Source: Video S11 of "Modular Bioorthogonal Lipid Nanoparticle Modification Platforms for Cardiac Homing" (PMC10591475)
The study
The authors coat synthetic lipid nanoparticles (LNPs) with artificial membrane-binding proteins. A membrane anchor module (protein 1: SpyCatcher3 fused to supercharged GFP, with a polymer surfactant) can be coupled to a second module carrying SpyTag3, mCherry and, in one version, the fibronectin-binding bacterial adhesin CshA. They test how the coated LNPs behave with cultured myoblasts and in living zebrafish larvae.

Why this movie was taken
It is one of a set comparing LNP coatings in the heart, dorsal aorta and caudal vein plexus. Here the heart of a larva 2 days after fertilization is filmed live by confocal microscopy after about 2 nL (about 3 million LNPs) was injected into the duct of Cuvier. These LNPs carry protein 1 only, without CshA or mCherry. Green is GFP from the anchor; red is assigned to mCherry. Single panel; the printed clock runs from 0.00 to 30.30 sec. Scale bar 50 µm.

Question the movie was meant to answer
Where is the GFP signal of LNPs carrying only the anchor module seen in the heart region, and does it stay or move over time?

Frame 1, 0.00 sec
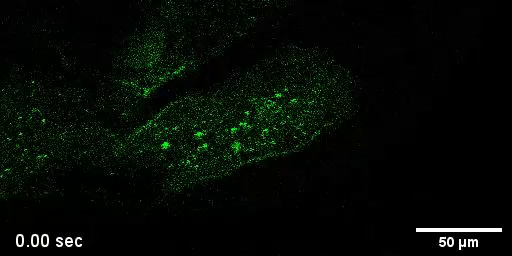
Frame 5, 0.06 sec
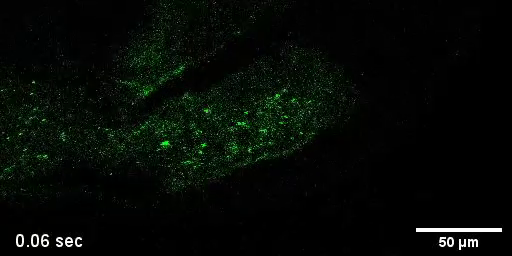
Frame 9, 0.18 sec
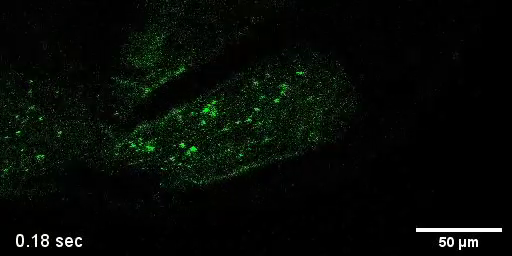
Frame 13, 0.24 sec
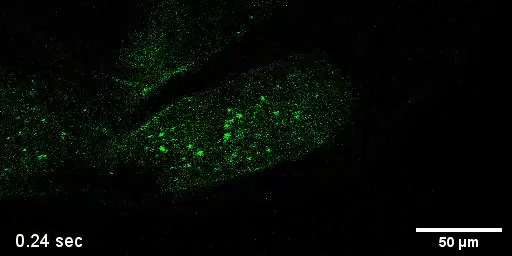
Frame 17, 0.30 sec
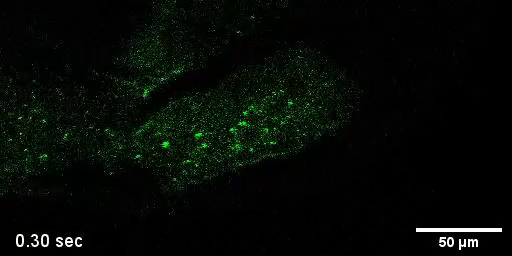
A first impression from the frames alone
Held LNP clusters reveal strongly anisotropic, beat-locked shear of the chamber wall. The notes say the pair travels together, but its geometry also changes in a stereotyped way. In the expanded phase (frames 87, 390) the pair lies almost across the chamber. At 0.00 s it is tilted, at 0.18 s it lies nearly along the line to the brightest punctum, and at 0.24 s it is at an intermediate angle before returning at 0.30 s. By eye on the contact sheets the pair turns by roughly 50-65 degrees while its spacing stays about 6-8 µm. The same orientations recur in frames 44, 217, 347, 823, 997, 1170, 1300 and 1473. The brightest punctum and the lower pair member keep nearly the same separation (about 22-25 µm) and direction throughout, so this is not rigid rotation: the gap-side member slides relative to that line and its perpendicular offset falls from about 7 to about 2 µm. Inference: the wall shortens or shears mostly across the chamber and little along it, or the gap-side cluster sits in another layer (for example endocardium versus muscle, separated by cardiac jelly) that slides each beat. Anchor-only LNPs might therefore serve as accidental strain markers, and the relative motion could help assign clusters to layers.

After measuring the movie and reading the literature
Neighbouring particle clusters swivel with every heartbeat
In one zebrafish larva's heart, two glowing nanoparticle clusters swing around each other by about 70 degrees and back in step with the heartbeat; the curved wall bending through a thin optical slice is the simplest explanation, and sliding between wall layers was not tested.

What could not be tested comes first: the movies are single optical planes without layer labels, so neither the tilt of the wall nor the layer carrying the particles can be measured.

What is seen is solid but small: one pair of clusters, in one larva, over about 95 beats. The heart beats at 3.15 Hz and is pictured 5.3 times per beat, so I folded all beats onto one cycle. The two clusters, about 7 um apart, can be followed through contraction and relaxation. A test with no tracking, simply the two brightest spots in a fixed box, gives a joining line at 95 degrees before contraction (25 of 26 frames), 162 in contraction (35 of 36), 149 while relaxing (25 of 29) and 118 at rest (57 of 71). Early and late halves agree. My first statistic, 95% of angle variance explained by phase, is inflated: shuffled windows still give 56-74%. All 14 frames checked match the first reader's description, but the distance to the brightest cluster is not constant near phase 0.36-0.50, and the gap-side cluster is lost from focus late in filling. Static tissue does not turn (36-39 degrees), and scan skew is negligible in the slow phases compared.

The pair is not unique. Three other close pairs in this chamber that could be followed through contraction or relaxation turn by about 30-50 degrees; one followed only during rest and filling does not. In S5 one of two checked pairs turns about 35 degrees, and in S8 one pair turns about 21.

The meaning is probably ordinary. The triangle with the brightest cluster shrinks in projection from 75 to 13 um2, far beyond the 17-25% mean endocardial area strain in PMC9203006. Together with the focus loss, and the buckling outline in S5, this points to a curved wall bending and tilting through a thin section (about 65%). Against it, neighbours predict only half the turn, leaving 2.8-4.1 um unexplained whichever neighbour is dropped, and displacements across the chamber are not a clean gradient. Sliding between layers therefore stays possible (about 18%).

The source paper reports only retention and colour. The nearest work I opened, PMC13312083, already shows uneven, anisotropic ventricular deformation with triads of muscle nuclei in 3D. What is left as new is that retained nanoparticle clusters happen to work as beat-locked markers. Fast volumetric imaging with both layers labelled would decide.

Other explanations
1. U lies on a different layer, or on a flap or ridge, that slides or bends relative to L. For: the stable 2.8-4.1 um leftover; another gap-side punctum shares U's large motion (-27,+15 px). Against: B and that punctum are nearly as badly predicted, so a non-linear single surface would do; no layer marker; blood-injected particles make a shared inner surface the simpler prior. Untested. Probability 0.18.

2. True in-plane anisotropic shortening, mostly across the chamber, as the main cause. For: the affine fit without U has stretches 1.19 and 0.65. Against: triangle stretch 0.14; a rough threshold outline in this plane changes about 10% in area and does not narrow clearly (mask failed in one listed bin). Probability 0.12 as main cause; likely contributes.

3. Different puncta swap in focus. For: U really is lost at phase 0.2-0.36, and phase 0.45-0.49 is smeared. Against: both are followed from 0.40 to about 1.05; the gradual 162-149-118 sequence is recovered with no tracking. Probability 0.04.

4. Scan skew, blending, splicing or tracking-window bias. Against: slow phases, no duplicates, static pair 36-39 deg, fixed-box test. Probability 0.01.

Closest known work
Nearest: PMC13312083 (opened, passages): light-sheet tracking of heart-muscle nuclei at 4-6 dpf, triads of nuclei as deformation markers, 'regionally anisotropic ventricular strain', rotation-invariant coordinates because the heart twists. Same: triangle of markers across a beat, uneven deformation. Differs: 3D, muscle nuclei, older larvae.
PMC9203006 (opened, passages): endocardial membrane imaging; mean area strain 17-25%, squeezing of intra-trabecular spaces. No particle pairs.
PMC10283270 (opened, passages): 3 and 7 dpf cell tracking; relative distance between cells varies with location.
PMC8284633 (opened, passages): segmental wall displacement, 3-5 dpf.
PMC6463132 (opened, passages): cardiac jelly review, mainly chick; endocardial tube flattens and folds at systole.
LEFT AS NEW: only that retained LNP clusters act as beat-locked markers, shown for one pair in one 2-dpf larva. Eight searches found no such use. Salehin 2023, cited there on anisotropic ventricular deformation, was not opened.

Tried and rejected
The shuffle test of a check was too lenient, because search windows follow the mean track; replaced by shuffled-window and fixed-box tests. The first fixed box found no rest pairs because it included B at its edge and the script stopped; repeated with a box excluding B. Splicing and drift: none found. S8 lumen distances: threshold took the outer outline, not used. A second S5 pair jumps near an edge, not counted. Automated pair statistics contain merges and switches, not used as effect sizes. Chamber-outline strain: one failed mask, used as rough guide only.

